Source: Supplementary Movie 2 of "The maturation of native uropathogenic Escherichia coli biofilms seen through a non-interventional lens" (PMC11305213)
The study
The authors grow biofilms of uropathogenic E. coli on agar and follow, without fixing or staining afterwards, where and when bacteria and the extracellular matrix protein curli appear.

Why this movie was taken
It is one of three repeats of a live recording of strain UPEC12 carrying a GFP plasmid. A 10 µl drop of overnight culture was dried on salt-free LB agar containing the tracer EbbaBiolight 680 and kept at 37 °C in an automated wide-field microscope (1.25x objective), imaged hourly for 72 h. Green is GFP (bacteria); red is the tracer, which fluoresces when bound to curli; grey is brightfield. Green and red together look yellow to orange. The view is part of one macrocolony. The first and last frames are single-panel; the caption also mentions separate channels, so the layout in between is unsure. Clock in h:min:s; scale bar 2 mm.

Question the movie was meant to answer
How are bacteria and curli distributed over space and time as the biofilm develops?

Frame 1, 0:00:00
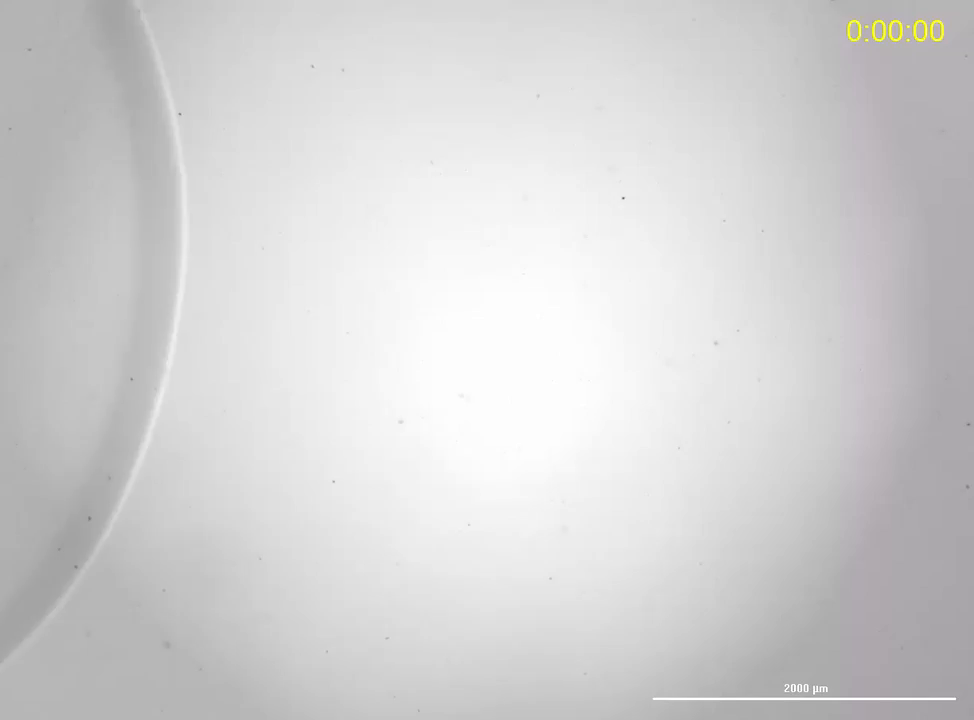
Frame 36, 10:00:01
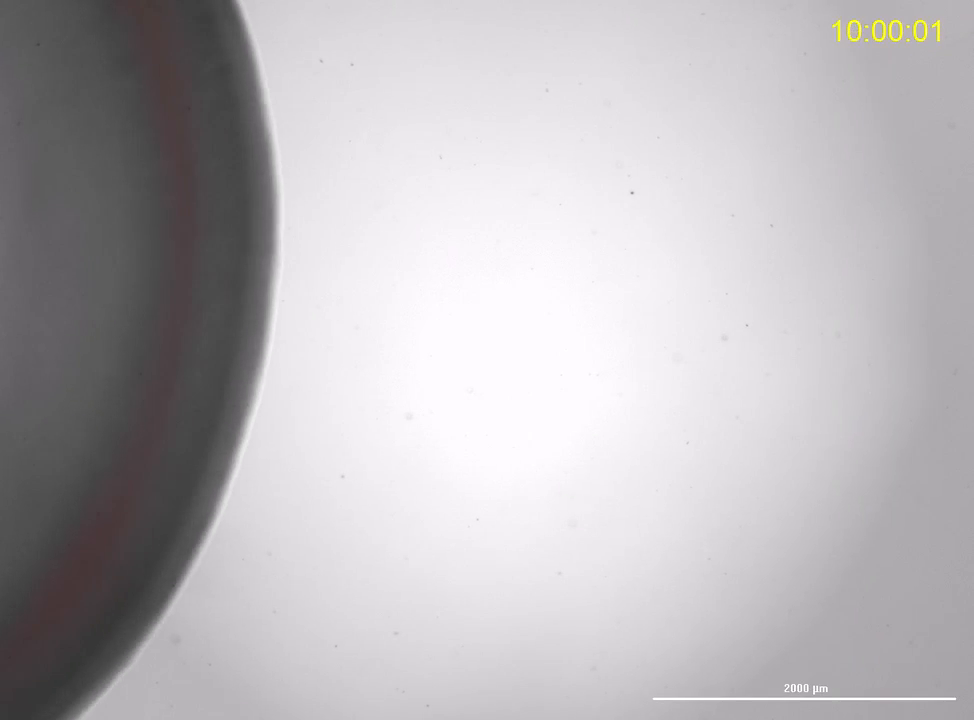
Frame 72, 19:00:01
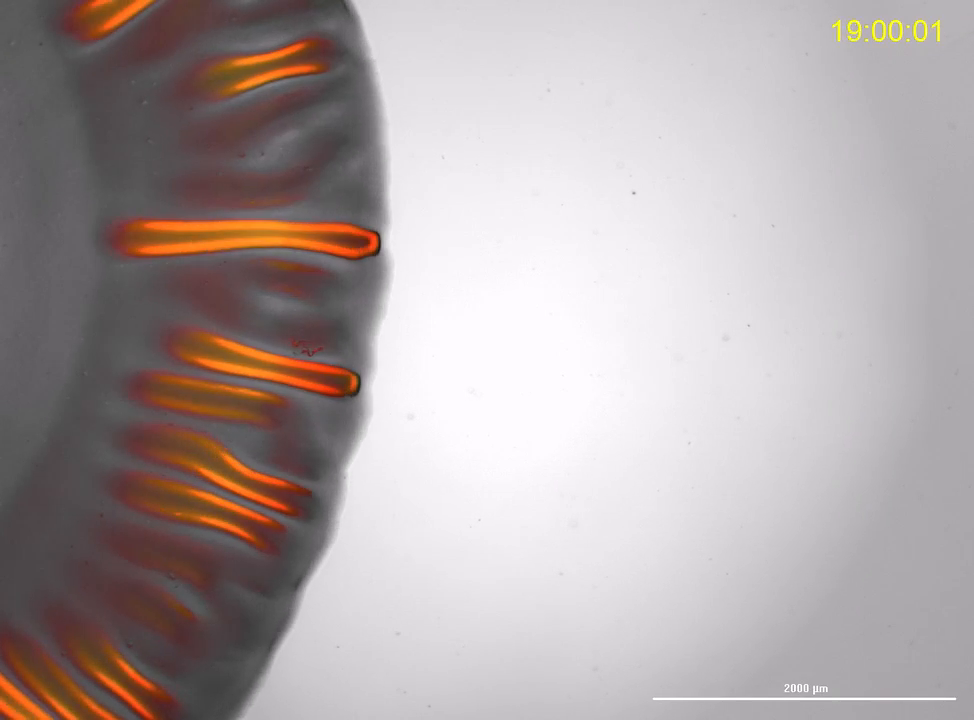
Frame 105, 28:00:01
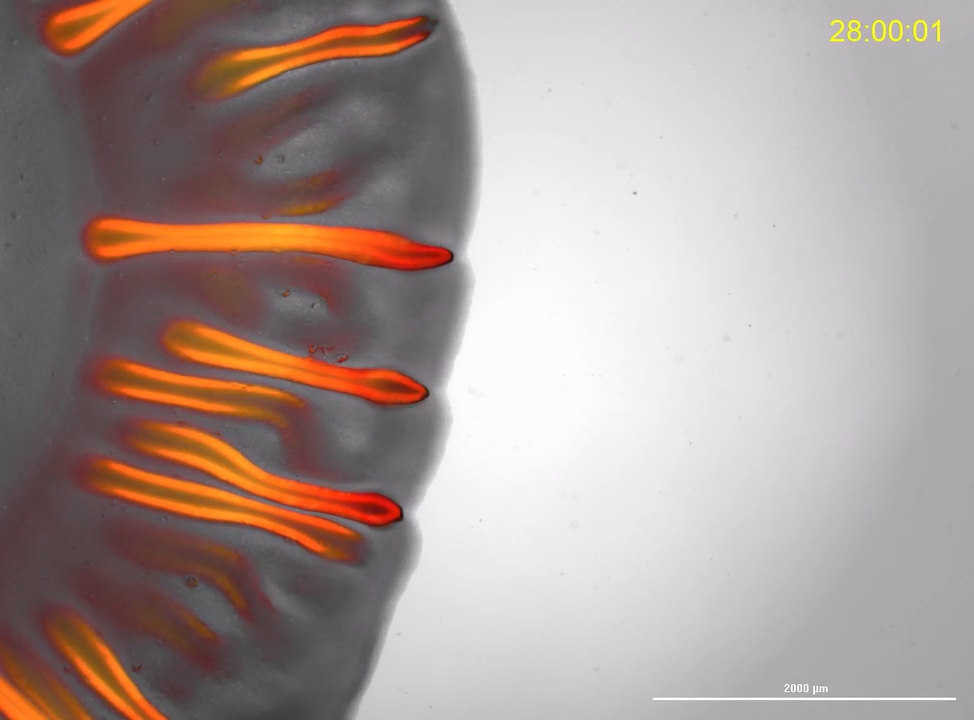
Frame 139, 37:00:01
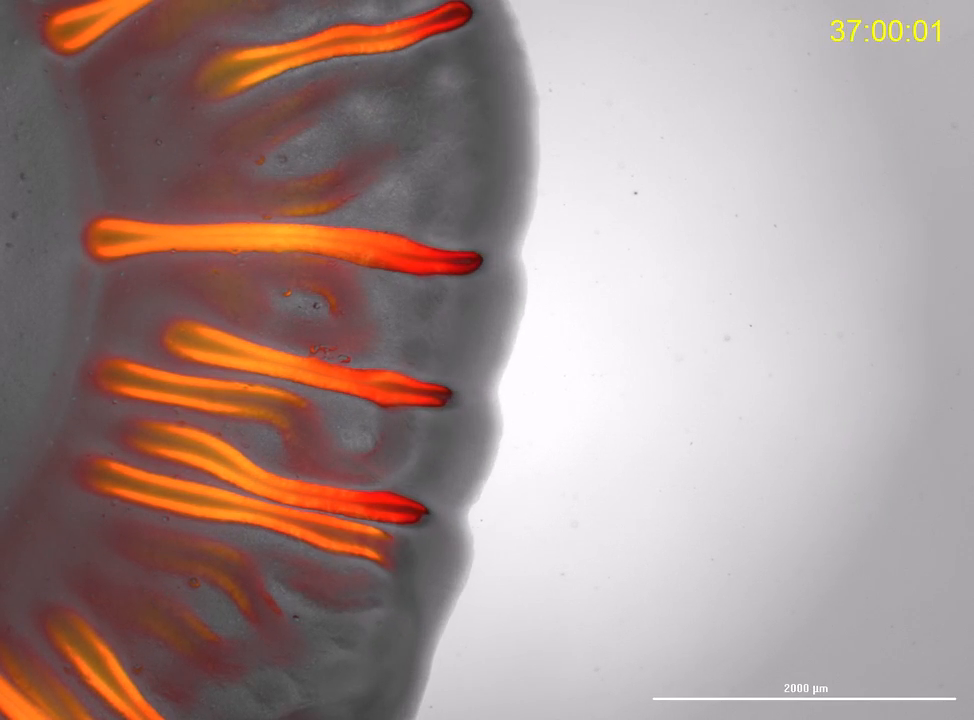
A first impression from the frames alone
Regular dark lens-shaped sites on the front foreshadow the spacing of the main ridges, but sit to one side of them. Seen: small dark lenses appear inside the front at about 12 h, are clear at 14-16 h, ride outward with it and are nearly gone by 18 h. The three nearest the main ridges are about 0.85-0.9 mm apart. The ridge tips that reach the front at 18-22 h have almost the same spacing but lie about 0.3 mm to the same side of each lens. Agar specks hold still, so stage drift does not explain the offset. The notes do not mention these sites. Inference: the rim may acquire a mechanical pattern (local lifting, steep rim segments or trapped liquid) with the same wavelength as the ridges, before ridges arrive. A ridge would then break through beside a lens rather than at it. Three pairs could still match by chance.

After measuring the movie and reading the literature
Rim marks do not reliably forecast biofilm ridges
Small dark lenses do appear just inside this E. coli colony's edge before its ridges arrive, and here all four ridges lie a little to the same side of one, but two of the six lenses have no such ridge and two other colonies do not repeat the pattern, so the lenses are not shown to forecast ridges.

A drop of this E. coli strain first spreads as a smooth disc. At about 12-14 h its outer zone crumples into radial folds, and a few become tall curli-coated ridges that push to the edge. The first reader saw dark lenses at the edge beforehand and proposed that they share the ridges' spacing but sit to one side.

The deciding tests come first. Two others, height at the rim and mutants at 12-18 h, cannot be run on these data. Repetition could be tested, and it failed: neither of two other colonies shows discrete lenses with this rule.

The lenses are real. Unwrapped around the colony centre, they are dark slits 50-60 µm inside the edge, clear at 14-16 h, that keep their angle while the front moves about 330 µm.

In this colony the link to ridges is better than I first reported. Besides the three named pairs, a fourth ridge that arrives at about 28-29 h also lies on the same side of a lens. So 4 of 4 ridges lie 0.2-0.3 mm to one side of a lens, with a chance of about 0.01 for such even offsets. That value is uncorrected and post hoc, and the fourth lens at 15 h stretches across the ridge's front. Two of the six dark sites have no ridge on that side through 37 h, and the sites are unevenly spaced. The offset is also close to the ordinary fold spacing at 14 h, so it may only mean the next fold along.

In the third repeat, 3 of 3 ridges arrive without a lens beforehand, though the same detector finds the ridge-tip spots and one lens with no ridge tip at it. Faint shading there does give matching offsets at 15 h (p 0.02), but not at 14 h (p 0.13). In the first repeat the rim is a nearly continuous dark line. Two of four ridges emerge in breaks, one almost on a dark peak, one at average darkness, and the same offset test gives p 0.53 and 0.11.

The likeliest account is optical: a steep edge bends transmitted light away and looks dark, as ridge walls do. The front tends to be slower at dark rim in two colonies, marginally, and not in the third. Steepness and cause are inferred. A common cause, sideways compression making both folds and rim irregularities, remains plausible.

The paper does not discuss rim marks, although Fig. 4A shows the dark rim of repeat 1. Radial buckling near the edge is known in V. cholerae and E. coli. What is left is a description of transient lenses in one colony, not a forecast.

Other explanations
1. Shared tangential compression (about 25%): one stress makes both folds and rim irregularities, so they are spatially related without one guiding the other. For: both appear at 12-14 h; 4 of 4 main ridges related to a lens; offset about one fold spacing. Against: mmc4 folds at the same time with almost no lenses.
2. A rim pattern that sets ridge positions, ridges breaking out beside each lens (about 12%). For: 4 of 4 ridges, p 0.01 post hoc in one colony. Against: 2 of 6 lenses without a + side ridge; 3 of 3 mmc4 ridges without a lens; mmc2 test p 0.53 and 0.11.
3. Lifted gap or trapped liquid under the rim (about 6%). For: sharp lens outline. Against: the mmc2 dark band keeps a slight green excess (41/43/41 at 15 h, 38/40/34 at 16 h), odd for a cell-free gap; overlays limit this test, and the main-movie lenses show no green excess either way.
4. Drift, stitching or lighting artefact (about 2%). Against: marks move with the colony while agar specks stay. Lighting differs in mmc4, which could lower lens visibility, but tip spots and one lens are detected there.

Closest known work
PMC6453567 (Yan 2019, opened at passages), nearest: V. cholerae colonies on agar form radial wrinkles and blisters at the periphery from tangential compression, with light profiles taken along the rim. Same: compression-driven radial pattern near the edge. Differs: no separate dark rim marks offset from later ridges in the passages read.
PMC8579398 (opened at passages): E. coli AR3110 radial wrinkles at the periphery become delaminated buckles. Same organism and process; no rim marks in the passages read.
PMC3936827 (opened): E. coli 'crowning', a ring inside semisolid agar, different.
PMC8605384 (not opened, listed): Salmonella optotracing, same assay family; not checked.
Left as new: only a description of transient discrete rim lenses in one colony (segmented dark rim in a second), with an unreplicated one-sided offset to ridges.

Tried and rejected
My first version said most lenses had no ridge on a consistent side; adding the late fourth ridge makes it 4 of 6 with one, so that was wrong and is withdrawn. Lens as simple front notch: edge-darkness correlation -0.34 to 0.00 in main, not significant by circular shift (p at least 0.10); it reaches significance in some hours in mmc2 (r about -0.3 at 12, 15, 16 h) and mmc4 (r -0.52 at 15 h), a check. Rim brightness as an early predictor of tips: only at 15-16 h in main, 15 h in mmc2. Limits: circle fits looser for mmc2 and mmc4 (residual 9 and 5 px); mmc2 edge values at 22-24 h failed and were not used; lens lists and ridge tips were chosen after viewing, and p values are uncorrected.

